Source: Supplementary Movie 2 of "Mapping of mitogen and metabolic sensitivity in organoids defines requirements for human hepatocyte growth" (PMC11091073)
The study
The authors grow organoids from human fetal hepatocytes and from commercial primary human hepatocytes (PHHs, postnatal donors), embedded in domes of basement membrane extract, and test how culture factors affect their growth, metabolism and cell identity.

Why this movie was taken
It gives examples of PHH organoid cultures kept in hepatocyte expansion medium supplemented with IL6 (100 ng/ml) and the FXR agonist cilofexor ("FXRa", 10 µM), as part of describing these cultures. The images appear to be transmitted light (brightfield), with no fluorescent marker. The first and last frames show different fields, apparently at different magnifications, so the file may be several clips joined together; many frames are repeats. Organoids lie at different depths in the gel, so some are out of focus. The donor, passage, frame interval and scale are not stated for this movie. It is also not stated whether changes between frames reflect time or a change of focus, so apparent size changes need caution.

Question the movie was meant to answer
What do PHH organoids in this medium look like (shape, wall, interior), and how much do they vary?

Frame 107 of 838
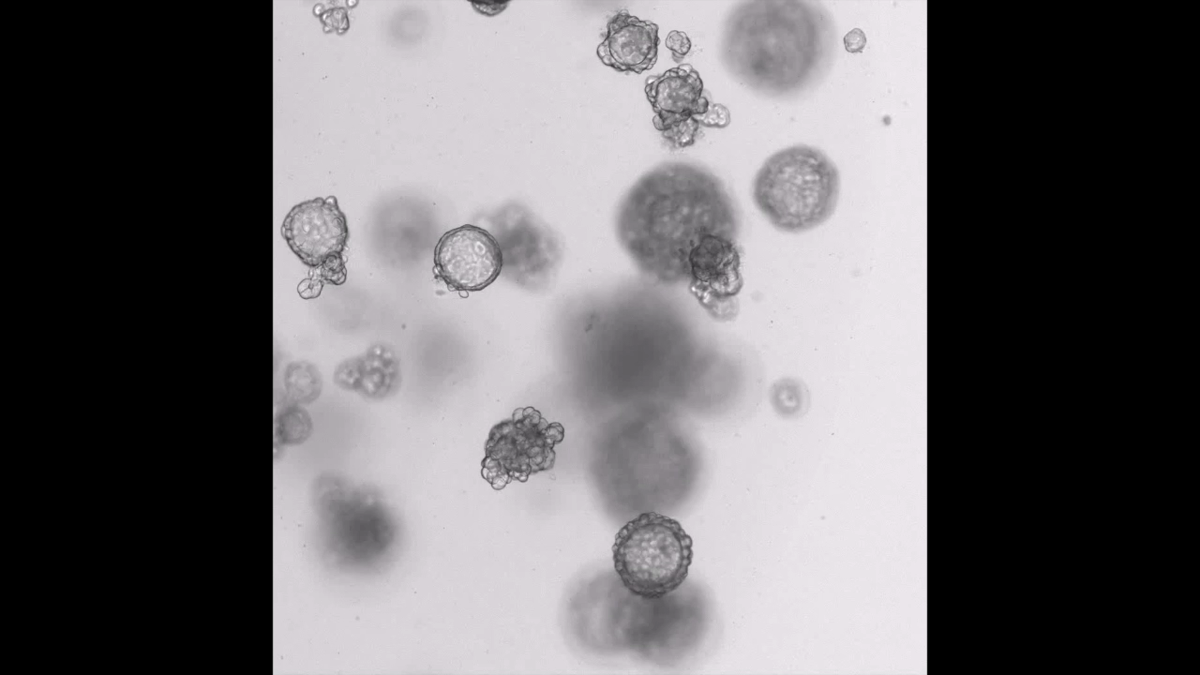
Adult human hepatocytes rarely divide in the healthy liver, but after injury they re-enter the cell cycle. Here, one primary hepatocyte organoid line, at passage 3 by the opening title, is held in a basement membrane gel that engages its cells' integrins, while the medium supplies growth signals. From other work, IL6 acts through gp130 and STAT3 to prime hepatocytes for regeneration, and with EGF and HGF it sustains mouse hepatocyte expansion (PMC9708838). FXR, the bile acid receptor that cilofexor activates, restrains bile acid synthesis and supports liver regrowth in mice (PMC5003899). The movie asks what architecture human hepatocytes build under both cues, and how uniform it is.

The culture already holds organoids of several forms. Some cells have joined into round, smooth-edged structures with a thin, well-defined rim and a paler, cobbled centre, which suggests an epithelial wall around a lumen, with the cobbles probably being wall cells seen face-on. Others form a sphere ringed by bulging cells, while several make compact, grape-like clusters whose rounded cells protrude individually, closer to the form described for primary hepatocyte organoids elsewhere (PMC13039810). A few spheres carry lobed clusters at one side, either outgrowths or neighbours that have met or overlap in depth. Sizes range from tiny clumps to large spheres, probably reflecting unequal fragments left by passaging, unequal proliferation, fusion or lumen swelling. Shape alone cannot establish hepatocyte or biliary-like identity.

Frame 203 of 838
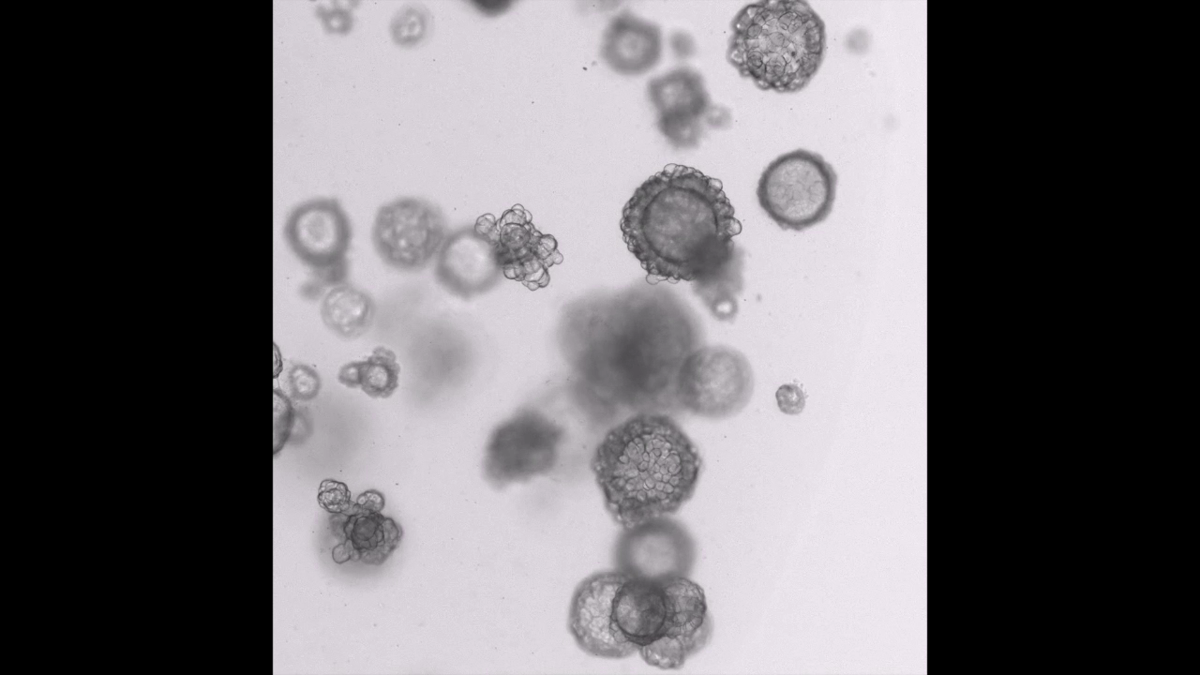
The organoids stay in place while the focal plane moves through the gel, so this interval shows their architecture in depth rather than growth. One smaller, isolated sphere is crossed almost completely: a pavement of cells gives way to a thin, double-edged rim around an interior with no sharp cell borders, and then a second pavement sharpens inside the blurred rim. That sequence is what a hollow shell one cell layer thick would give, and a solid ball of cells would not. The large sphere beside the dark cluster goes halfway, from a cap of tightly packed, cobbled cells to a wall of outward-bulging cells around a smooth-edged centre. Such cavities could form if the cells turn their apical faces inward and secrete ions or bile acids that draw in water, but no polarity marker tests this here.

The grape-like cluster touching the thin-walled sphere sharpens only as that sphere blurs, so these are probably neighbours overlapping in depth rather than an organoid and its bud. Its cells remain individually rounded, with no large cavity evident. Cystic and clustered forms therefore coexist in the same medium, so the added cues do not impose one shape.

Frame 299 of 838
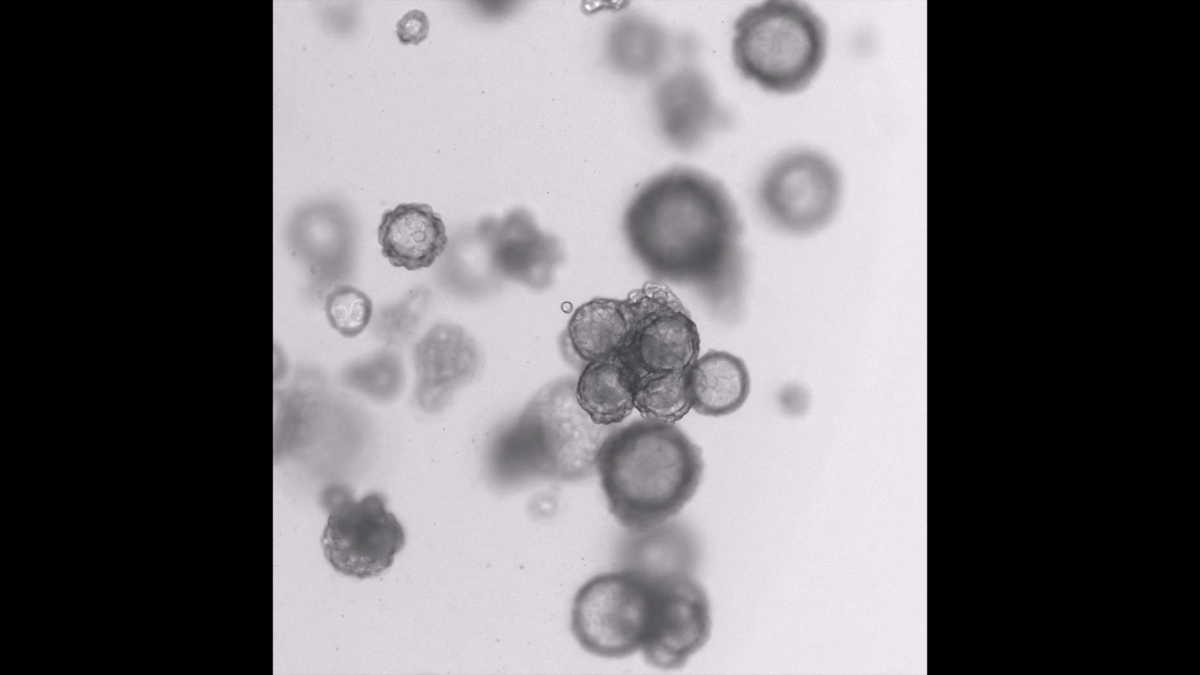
The organoids again keep their places while focus moves through the gel, so this interval adds anatomy rather than growth. The dark central mass proves to be a compound structure: it resolves into at least four rounded lobes packed around a dense core, each lobe a multicellular sphere with its own fine-textured wall. Several show a smooth inner outline inside a bumpy outer one, so separate cavities are plausible. The lobes could come from repeated budding, from partial fusion, or from neighbours growing into contact; without a time course these cannot be told apart.

The thin-walled sphere touching this body is crossed from a cobbled cap, through a double-edged rim, to a sharp honeycomb of cell borders on its far side, so it is probably a closed, hollow shell. The large sphere next to the compound body loses its cobbled cap and shows a wall of plump, outward-bulging cells around a smoother centre, and a smaller sphere does the same, so this shell-like build is shared across sizes. The bulges probably reflect rounded cells whose outer faces are not pulled flat.

Elsewhere a grape-like cluster fades as a broader, rounded body with a bumpy edge begins to sharpen behind it, either another part of the same organoid or a neighbour lying in line with it.

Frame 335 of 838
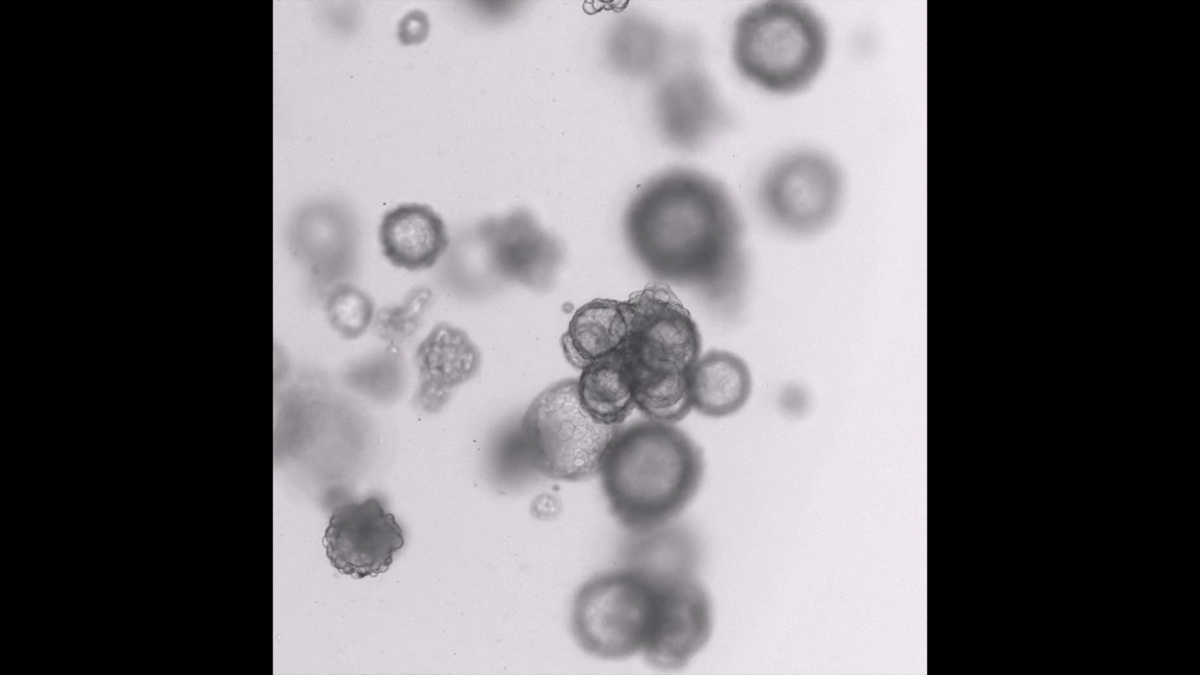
The organoids hold their positions and sizes as focus continues through the gel, so again this is anatomy in depth, not growth. A pale, thin-edged sphere tucked against the compound organoid sharpens into a pavement of close-packed, rounded-to-polygonal cells. Cells sharing borders like this suggest a cohesive epithelial sheet seen face-on, probably held by cell-cell junctions and stretched over a fluid-filled cavity, although this plane does not show the cavity itself.

Within the compound organoid, further curved outlines appear behind one of the outer lobes and inside others. It therefore probably contains more than the four lobes first resolved, stacked in depth, though infolded walls could look similar.

Nearby, small clusters sharpen into loosely outlined clumps of rounded cells with no obvious common cavity. The bumpy body behind the grape-like cluster now shows individual cells bulging along its sharp margin. This is about 20 focal steps past the plane where the cluster was sharp, whereas the large spheres run from cap to mid-depth in only five to seven. The cluster and the body are therefore probably two organoids stacked in depth, although a narrow connection between them cannot be excluded.

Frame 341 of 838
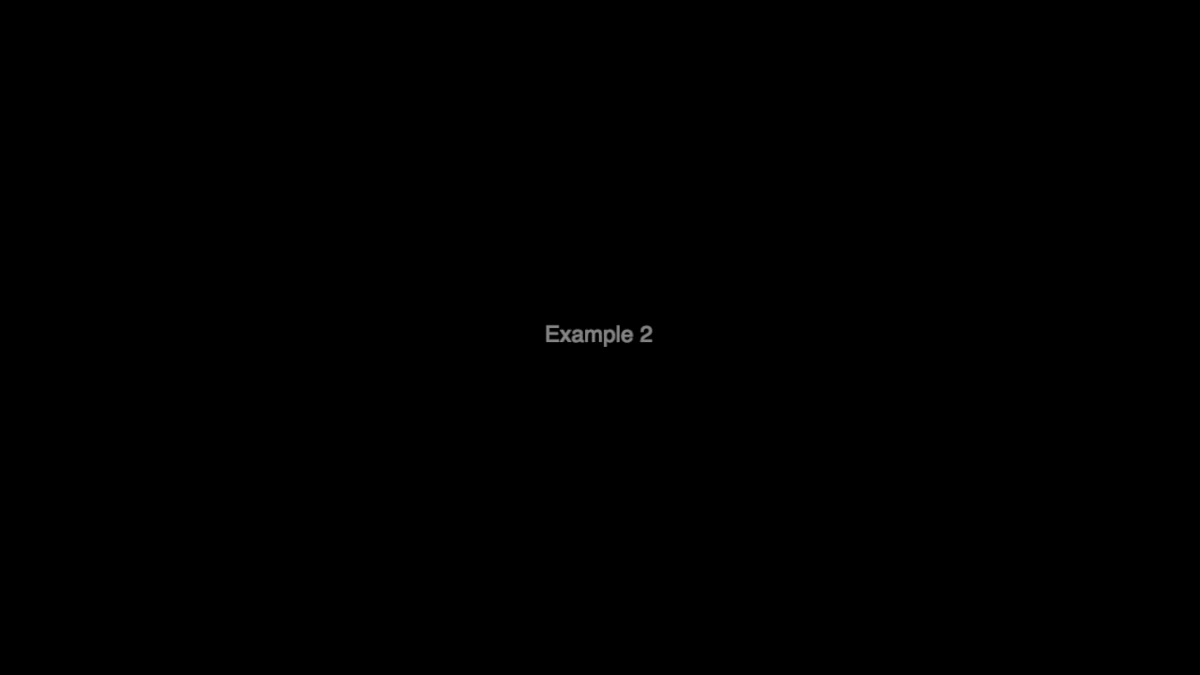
No organoids are visible now: a title card reading "Example 2" ends the first example, so the culture shows no biological change here. This confirms that the file joins separate examples, and any difference in organoid size or form after this point should not be read as growth, swelling or collapse of the organoids already described.

The first example leaves a clear point to test. Human hepatocytes given IL6 and the FXR agonist built cohesive, probably hollow spheres, multi-lobed bodies and grape-like clusters side by side in one gel. If the second example holds the same mix, that variety is probably a recurrent feature of this culture. If one form dominates, local density or differences among the starting cells could be responsible. Donor or passage is a less likely cause, because the opening title names a single organoid line at passage 3, presumably covering every example.

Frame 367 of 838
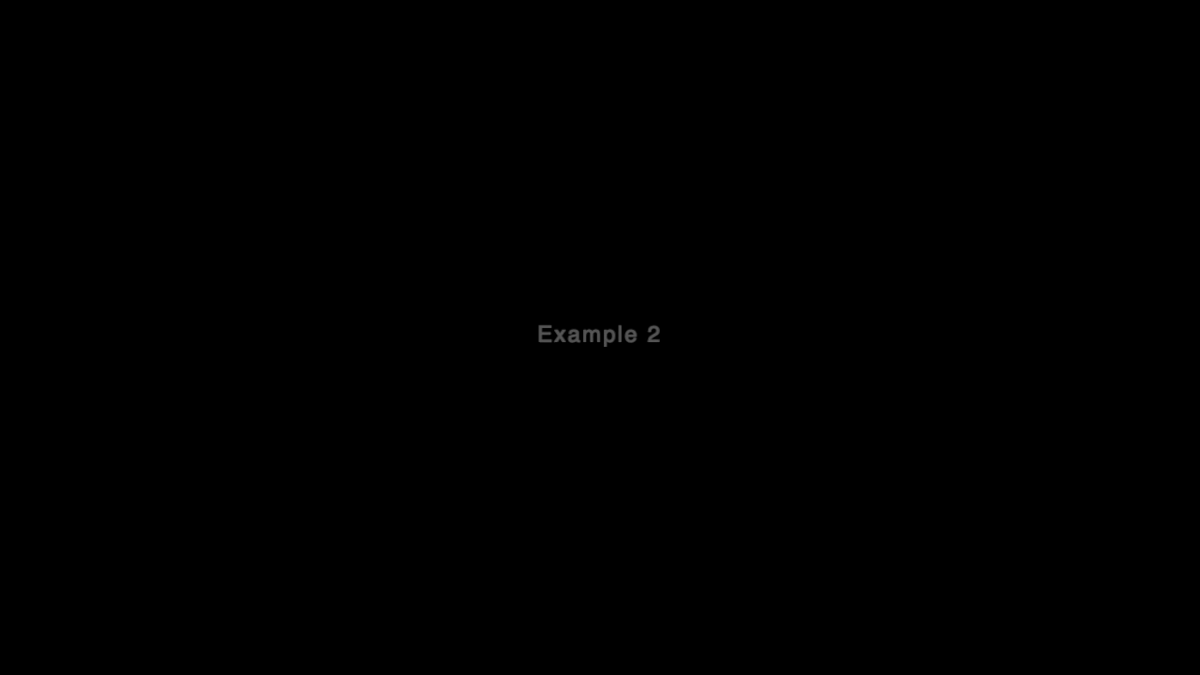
The culture shows nothing over this interval: the title card for the second example is still up and no organoids are in view, so there is no growth, movement or change of shape to interpret. The fading card says nothing about the cells.

The first example answers part of the structural question. Two of its smaller spheres passed from a face-on pavement of cells, through a continuous rim, to a second pavement, as a closed hollow shell should. Its largest spheres were followed only as far as the rim, so their far sides, and what fills any of these cavities, remain open. In the next field, a large sphere that closes again beyond its rim would extend that reading. Cells filling every plane would instead favour a solid aggregate, as hepatocytes can also form (PMC12893922), with bile canaliculus-like spaces between neighbours too narrow to resolve reliably in unlabelled transmitted light.

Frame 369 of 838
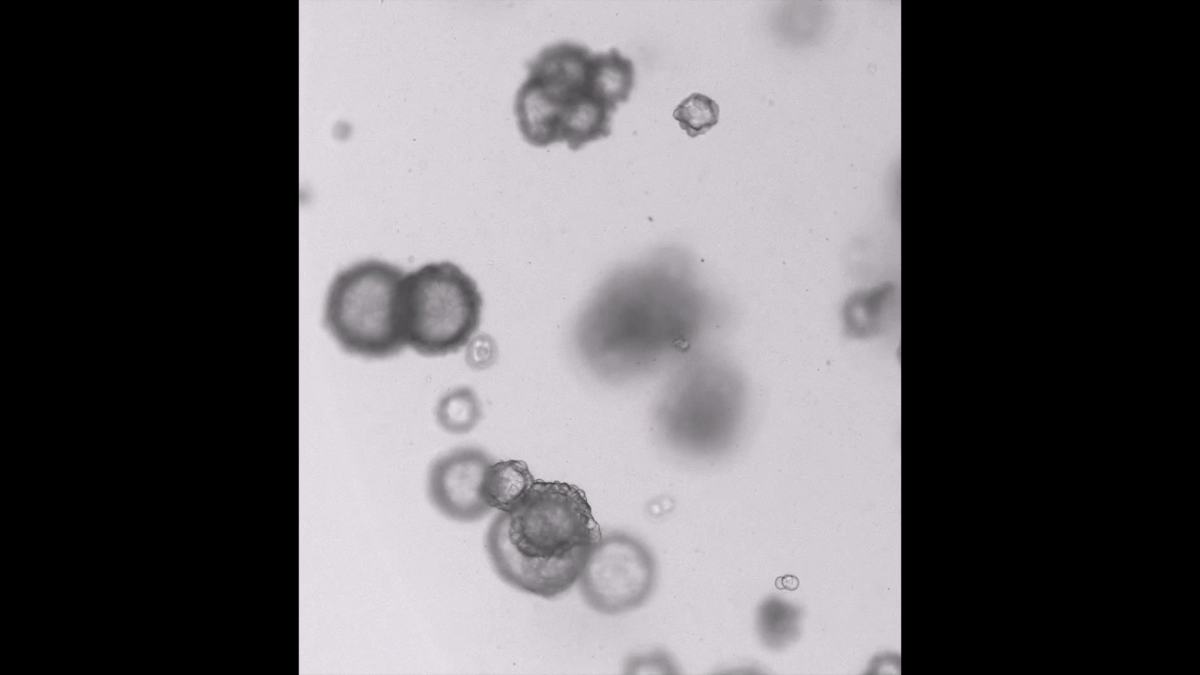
The second example opens on a different field, and these human hepatocytes have again built a mix of forms: round spheres, a multi-lobed body with at least four rounded parts, and small bumpy clusters. That makes the variety look like a recurrent feature of this passage 3 line in this medium, though nothing here shows growth over time and one line cannot speak for other donors.

The paired spheres darken where their outlines cross and differ in sharpness, so they are probably separate organoids overlapping in depth, although contact or early fusion remains possible. Next to a small bumpy sphere, a sharp, cobbled organoid lies across a larger, blurred one, probably another overlap rather than a bud.

A sharply focused doublet of what look like rounded cells sits among far larger organoids. It may be a slow or arrested founder, a recent division, a small fragment left by passaging or two cells that stuck together, so it fits unequal proliferation without proving it.

Broad rims around pale centres also need caution, since defocus can give a solid sphere that look; in this field no sphere has yet been followed through its depth.

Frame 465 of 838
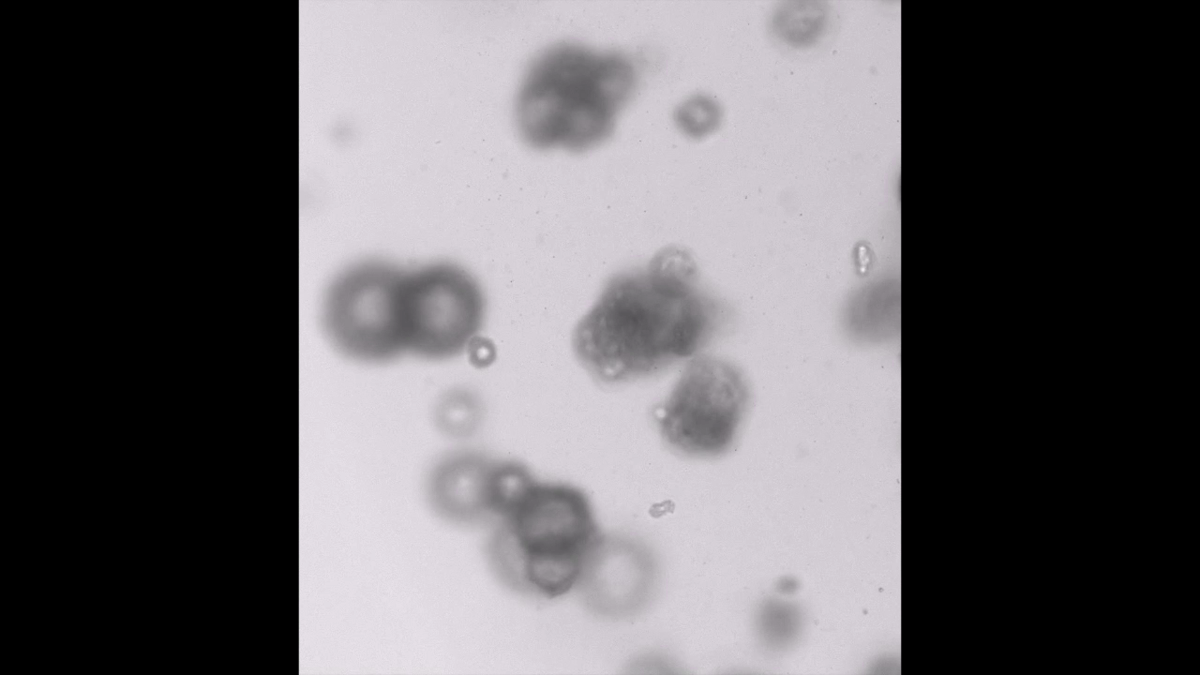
The organoids hold their places while focus moves to another depth, so this shows anatomy rather than growth. The two central masses begin to show bumpy, cell-studded edges, but their interiors are still dark and out of focus. That darkness could come from packed or multilayered hepatocytes, from several lobes lying over one another, or from trapped dead cells, so this depth cannot tell a solid aggregate from a group of small cavities. A pale, rounded body at the edge of the larger mass may be an outgrowth or a neighbour.

The small cluster beside the paired spheres shows distinct rounded cells when sharp, then a dark ring around a bright centre when defocused, so blurred rings are weak evidence for lumens.

In the overlapping stack, another rounded contour with a pointed tip sharpens next to the cobbled organoid, so there may be three overlapping bodies, or one lobed organoid across a sphere. A second small doublet sharpens at this depth, which fits unequal proliferation or small fragments left by passaging, without showing division.

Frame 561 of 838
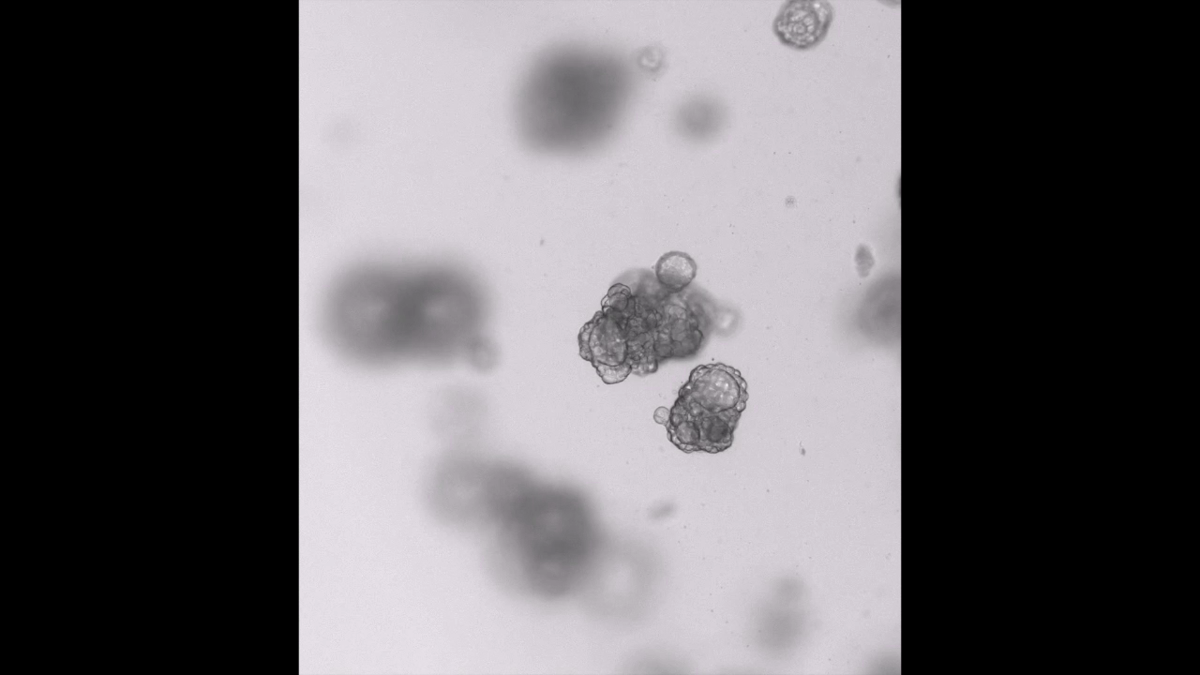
The organoids keep their places as focus reaches the plane of the two central masses, so this is again anatomy rather than growth. The lower mass proves to be compartmented: a large pale chamber with a smooth inner outline is edged by small bulging cells, and beside it lie at least two smaller rounded chambers, one noticeably darker, all inside one scalloped outer surface. These hepatocytes have probably enclosed several separate cavities within one body, by partial fusion or by opening more than one lumen, though lobes seen face-on could look similar.

The larger mass resolves into many rounded lobes and bulging cells with crisp borders, the grape-like form. Its outermost lobe also has a smooth inner outline ringed by bulging cells, so some "grapes" are probably small multicellular cysts rather than single cells. The cells probably keep adhering to one another while rounding at their free surfaces.

The pale body on the larger mass sharpens into a small sphere with a thin, smooth rim, probably a small cyst with a flattened wall, either budding or merely touching. Its contrast with the lobed mass shows that form varies even between immediate neighbours sharing the same medium.

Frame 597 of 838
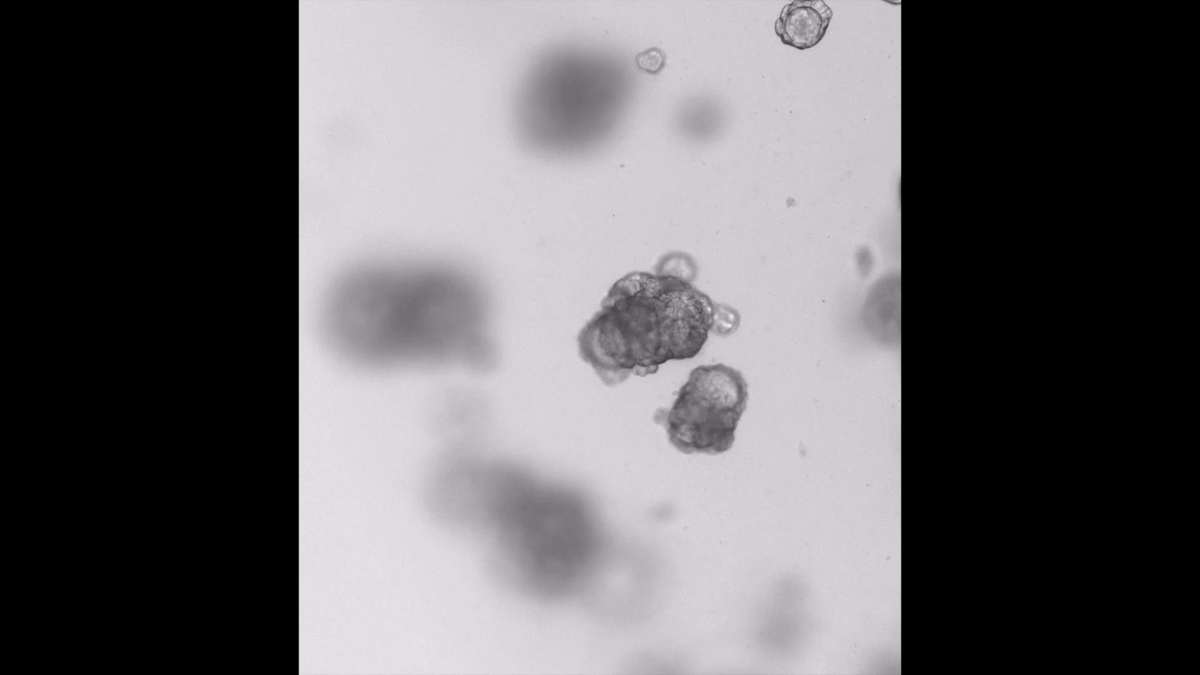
The organoids stay in place as focus moves on through the gel, so this interval again shows anatomy rather than growth. The small organoid at the upper right goes partway through the test set earlier: its cobbled pavement gives way to a ring of bulging cells around a smoother, pale centre. That pattern fits hepatocytes enclosing a cavity, probably held open by secreted fluid, although the far side has yet to close and a lumen is still inferred.

The larger central mass is built differently at its two depths. Its grape-like lobes blur while broader, rounded, fine-textured lobes sharpen behind them, so "grape-like" describes only one side. Partial fusion of neighbours or uneven growth could produce this.

The small thin-rimmed sphere blurs as those deeper lobes sharpen, making it less likely to be a bud from them. On the mass's other flank, a tiny clump of perhaps two or three rounded cells sharpens, either attached or simply close by.

